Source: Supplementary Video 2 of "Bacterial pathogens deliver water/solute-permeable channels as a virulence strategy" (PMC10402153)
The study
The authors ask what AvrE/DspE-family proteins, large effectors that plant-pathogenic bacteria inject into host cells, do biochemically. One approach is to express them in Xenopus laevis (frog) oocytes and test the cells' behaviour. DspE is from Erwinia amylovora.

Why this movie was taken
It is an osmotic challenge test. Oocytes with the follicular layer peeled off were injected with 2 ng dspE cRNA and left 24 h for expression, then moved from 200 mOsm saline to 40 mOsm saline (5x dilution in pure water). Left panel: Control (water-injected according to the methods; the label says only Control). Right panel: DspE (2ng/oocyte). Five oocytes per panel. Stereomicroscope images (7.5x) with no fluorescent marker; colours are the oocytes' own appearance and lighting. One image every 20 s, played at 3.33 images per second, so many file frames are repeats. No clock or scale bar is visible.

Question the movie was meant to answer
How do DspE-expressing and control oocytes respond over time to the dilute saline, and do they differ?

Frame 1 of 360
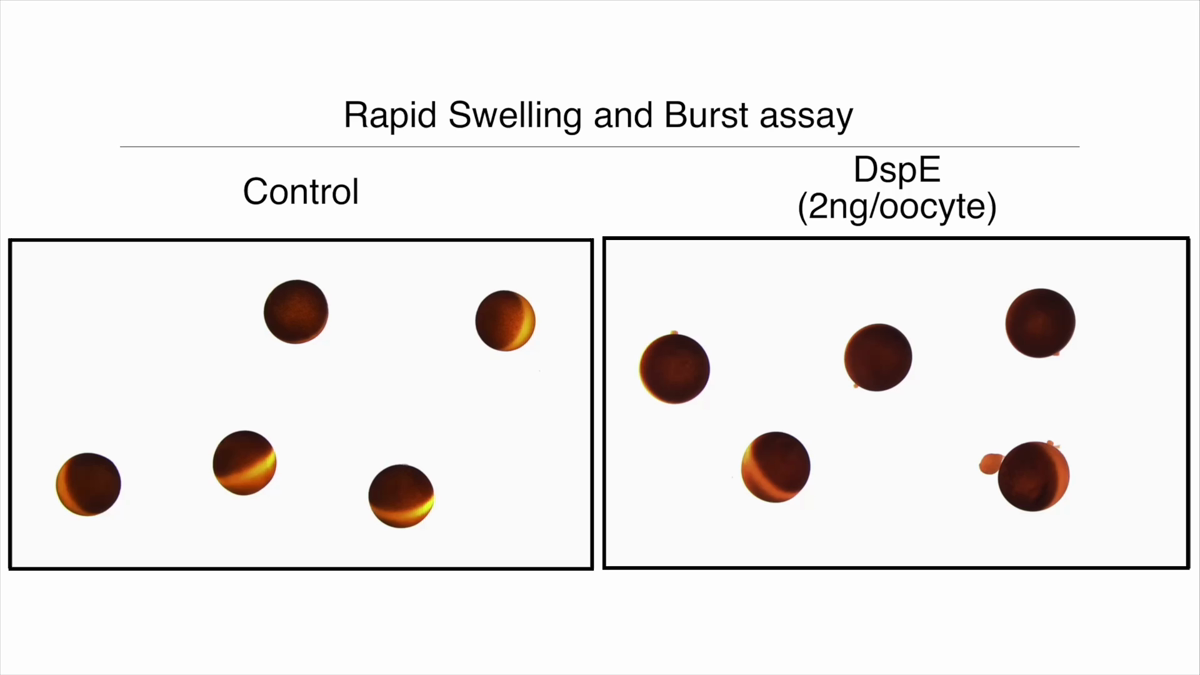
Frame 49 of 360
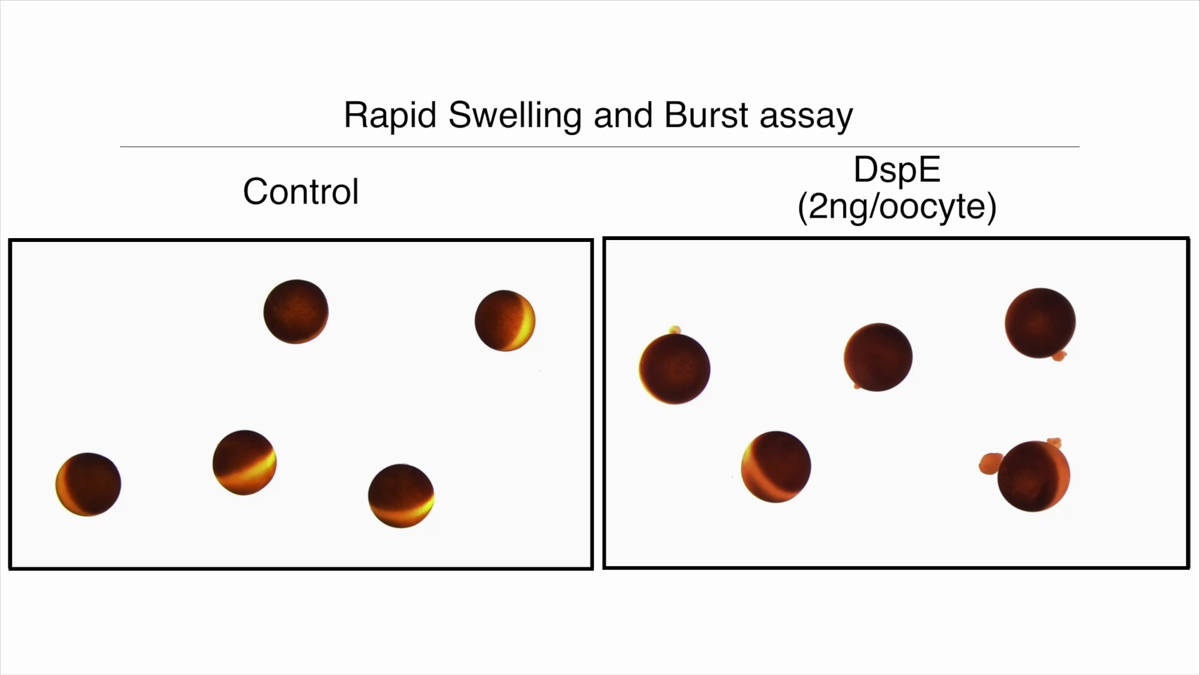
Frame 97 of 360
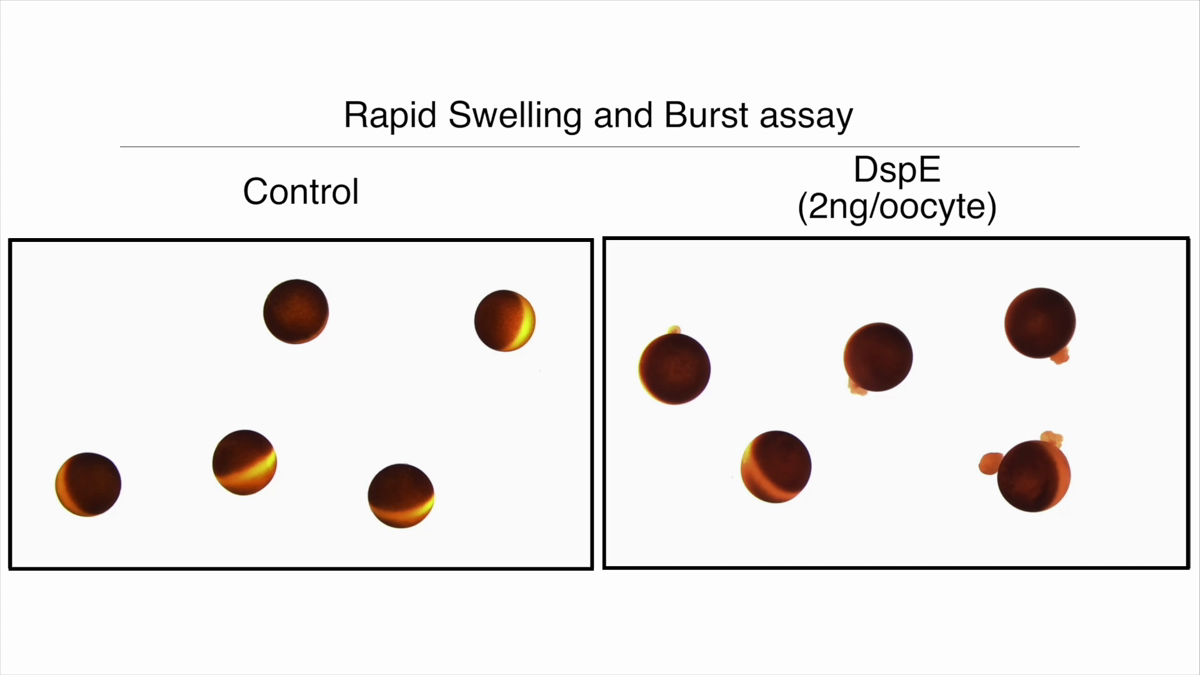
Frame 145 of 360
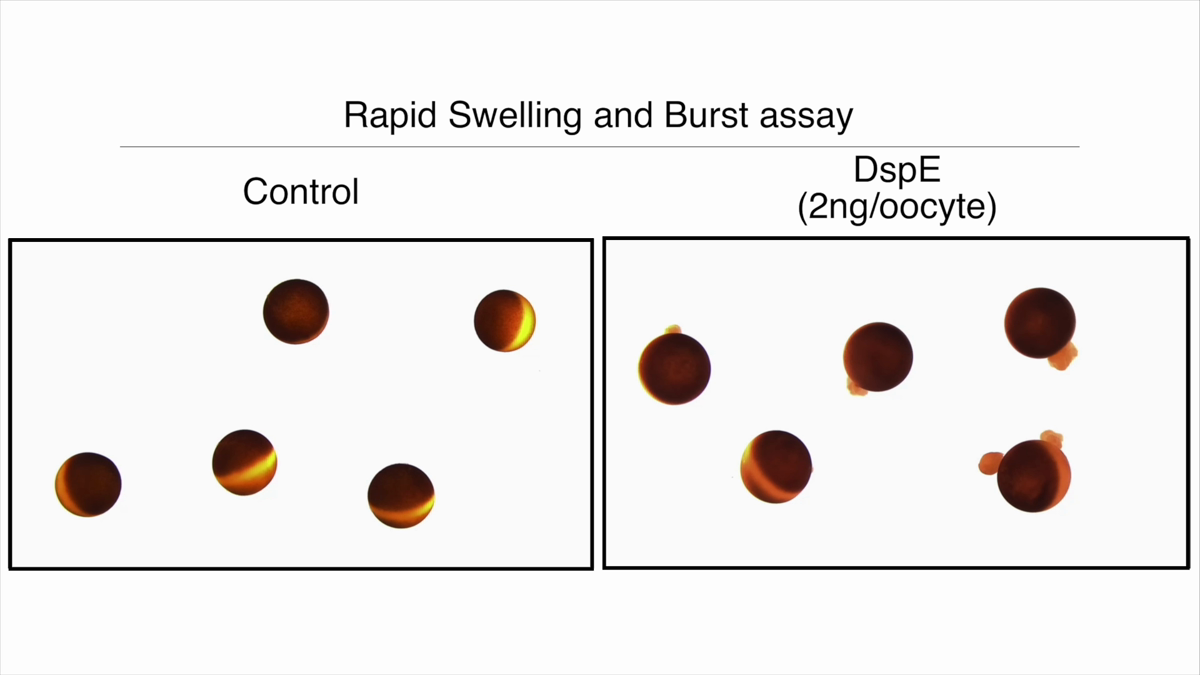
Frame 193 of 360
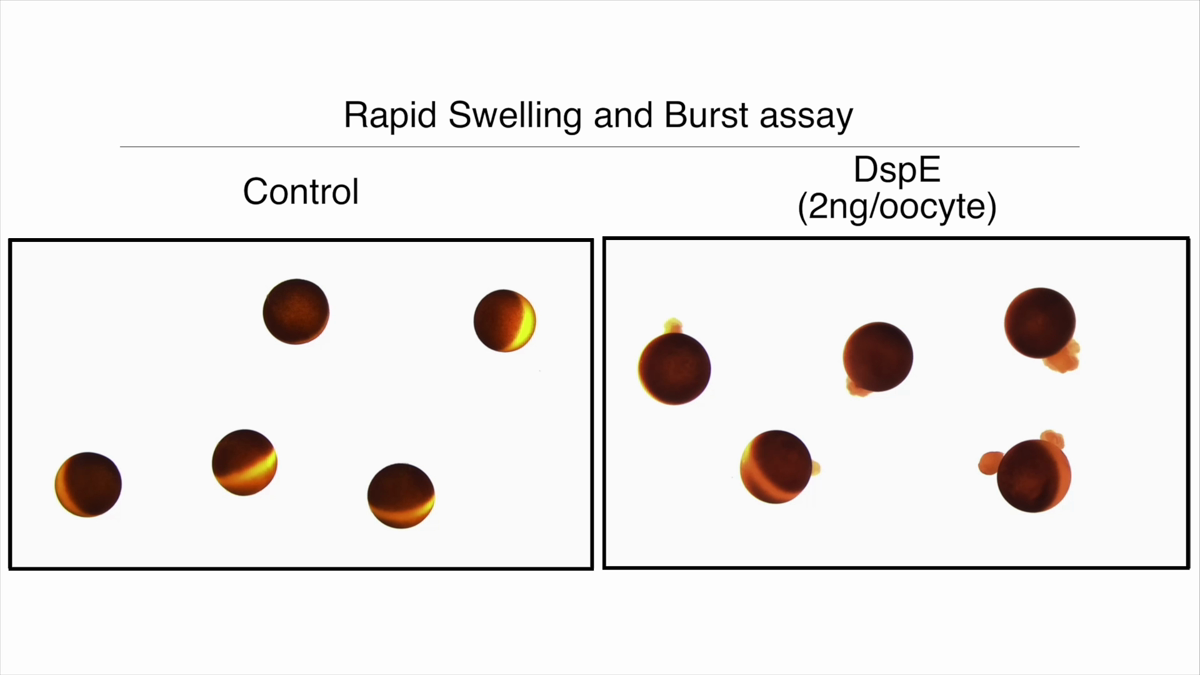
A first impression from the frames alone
DspE cell breaches after less relative swelling than controls survive. Frames and notes: the fifth DspE cell gains about 9% in volume from frame 1 before its first bump, whereas every control gains 14 to 17% by frame 353 and stays whole. Swelling rate alone therefore explains the rupture only if this cell had already swollen before frame 1. If its larger starting width is natural size or magnification, DspE must also lower the strain at which the surface fails, for example by weakening the cortex or by leaving a poorly healed wound. A higher strain rate is a third possibility. The notes leave surface weakening open, but this comparison makes it a testable fork.

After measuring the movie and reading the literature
DspE egg cell leaks early, probably already swollen
One DspE-making frog oocyte starts leaking after gaining about 9% in volume while five control cells survive gains of 14-18%, but all five DspE cells enter the movie larger than any control ever becomes, and the paper reports that DspE swells oocytes beforehand, so a weakened surface is not needed to explain it, though it was not tested.

Not tested, and not testable here: no cell was measured before transfer, controls were not taken to bursting, and no aquaporin cells were swollen to match. A shape test for pre-tension at the first frame failed to separate the groups. The cause is therefore inferred.

What is seen is clear but rests on one cell. Frog oocytes making the bacterial channel DspE swell and leak in dilute saline. Four of five DspE cells already carry blebs at frame 1. The one that starts smooth leaks at about 6 min after gaining 9.2-9.6% in volume, while five of five controls reach 14.2-17.9% without a bump. Threshold, drift and zoom do not explain this. The cell then swells on to 16%, so cytoplasm escapes locally while the rest of the surface holds.

The comparison sets each cell to zero at frame 1. Yet five of five DspE cells begin larger than any control becomes by the end, though the smallest only just, and the smooth cell breaches at 1.45 times the mean control starting volume, against a control maximum of 1.20. The paper gives a reason. DspE swells oocytes in ordinary saline, by about 170 nL at this dose and time against about 16 nL for water; a separate experiment shows it in six of six cells and not with channel-dead mutants; Fig. 2a pictures it. With an assumed resting volume of 750-950 nL, the cell probably breached near 1.3 times its original volume, against about 1.2 for controls. Of the reader's two branches, prior swelling is favoured, at about 0.7. That DspE 'must' weaken the surface does not follow.

The AvrE movie is mixed. Five of five AvrE cells start larger than any control ends. Three bulge at gains controls survive, one at about 10%, and one only after 21-22%. That scatter suits variable prior swelling and needle wounds, but does not exclude weakening in some cells. The weak injection site is the authors' statement; I cannot see it in these images.

Other results against a tidy answer: total-stretch ranges overlap if the cell was among the least pre-swollen; the size ratio is a little above prediction; and the movie's DspE-to-control difference is smaller than Fig. 2d plots.

The preprint and its Nature version report the baseline swelling and bursting but no breach threshold, and searches found no such comparison. What remains is a small caution: curves normalised to the first diluted image hide stretch already present.

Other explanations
1. DspE also weakens cortex, envelope or wound healing (about 0.12 as a needed part). For: early bulges in 3 of 5 AvrE cells; 4 of 5 DspE cells have blebs at frame 1; overlap at the low end of baseline swelling. Against: 1 AvrE cell gains 21-22% from an already large start before bulging; the fifth DspE cell swells on after leaking, so failure is local. No stiffness or matched-aquaporin test exists here. Not excluded.
2. Cell-to-cell variation in the needle wound. For: bulges start at single spots, and gains at onset range from about 0 to 22% in AvrE. It probably adds scatter on top of pre-swelling (about 0.3 as the main reason this particular cell failed when it did; overlaps with the main explanation). Wound position was not marked, so the site is the authors' statement and not seen.
3. Strain rate (about 0.1). The fifth cell swells at 2.2 then 1.7% of mean control volume per min, controls 1.1-1.2. Rate and total stretch cannot be separated.
4. Naturally larger cells or different panel magnification (about 0.1). For: all controls are smaller, and the legend's 7.5x cannot be checked; the paper's mean baseline predicts about 1.2, a little less than the 1.26-1.31 seen. Against: it recurs in AvrE.
5. Fit, drift or splice artefact (<0.02); rejected in checks.

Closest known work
Nearest: PMC10402153 (opened, passages and figures), this movie's own paper; same baseline swelling, burst and weak injection site. PMC10511319, the Nature version (opened, passages): the same statements. What is left as new is only the per-cell measurement of gain at breach against surviving controls, and that it is mostly accounted for by where zero is set.
PMC5936062 (opened, passages): bullfrog oocytes for aquaporins; vitelline membrane keeps shape and gives resistance; no burst strain in the passages.
PMC7339978 (opened, passages): AQP7 oocyte swelling; no burst strain in the passages.
PMC4210196 (abstract only): about 5% volume changes in aquaporin oocytes.
Seven searches returned no comparison of breach strain in effector and control oocytes; older aquaporin burst papers may lie outside this collection.

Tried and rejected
Results that went against my reading or gave no help:
- Tautness test: deviation from a circle at frame 5. The fifth DspE cell (1.59% overall, 0.55% beyond ellipse) is no rounder than controls (0.69-1.29%, 0.43-0.64%), so pre-tension is not visible in shape.
- 3 of 5 AvrE cells bulge at gains that controls survive, as the first reader's weakening idea would allow.
- Two other DspE cells show further extrusion at about 11% gain, also below the controls' final gain; these cells were already leaking.
- The smallest DspE cell at frame 1 exceeds the largest final control by only 0.06 px.
- The size ratio 1.26-1.31 is somewhat above the roughly 1.2 predicted by mean baseline swelling.
- Size of effect disagrees with Fig. 2d: the fifth cell gains about 1.7x the control absolute volume by 8 min, against about 3.5x plotted; cause unresolved.
Rejected: threshold, zoom and drift artefacts; small extra frame changes every 30 frames, probably compression refresh (inference). The first fit of the top-left AvrE cell failed and was redone. Fits after large bulges were not used.

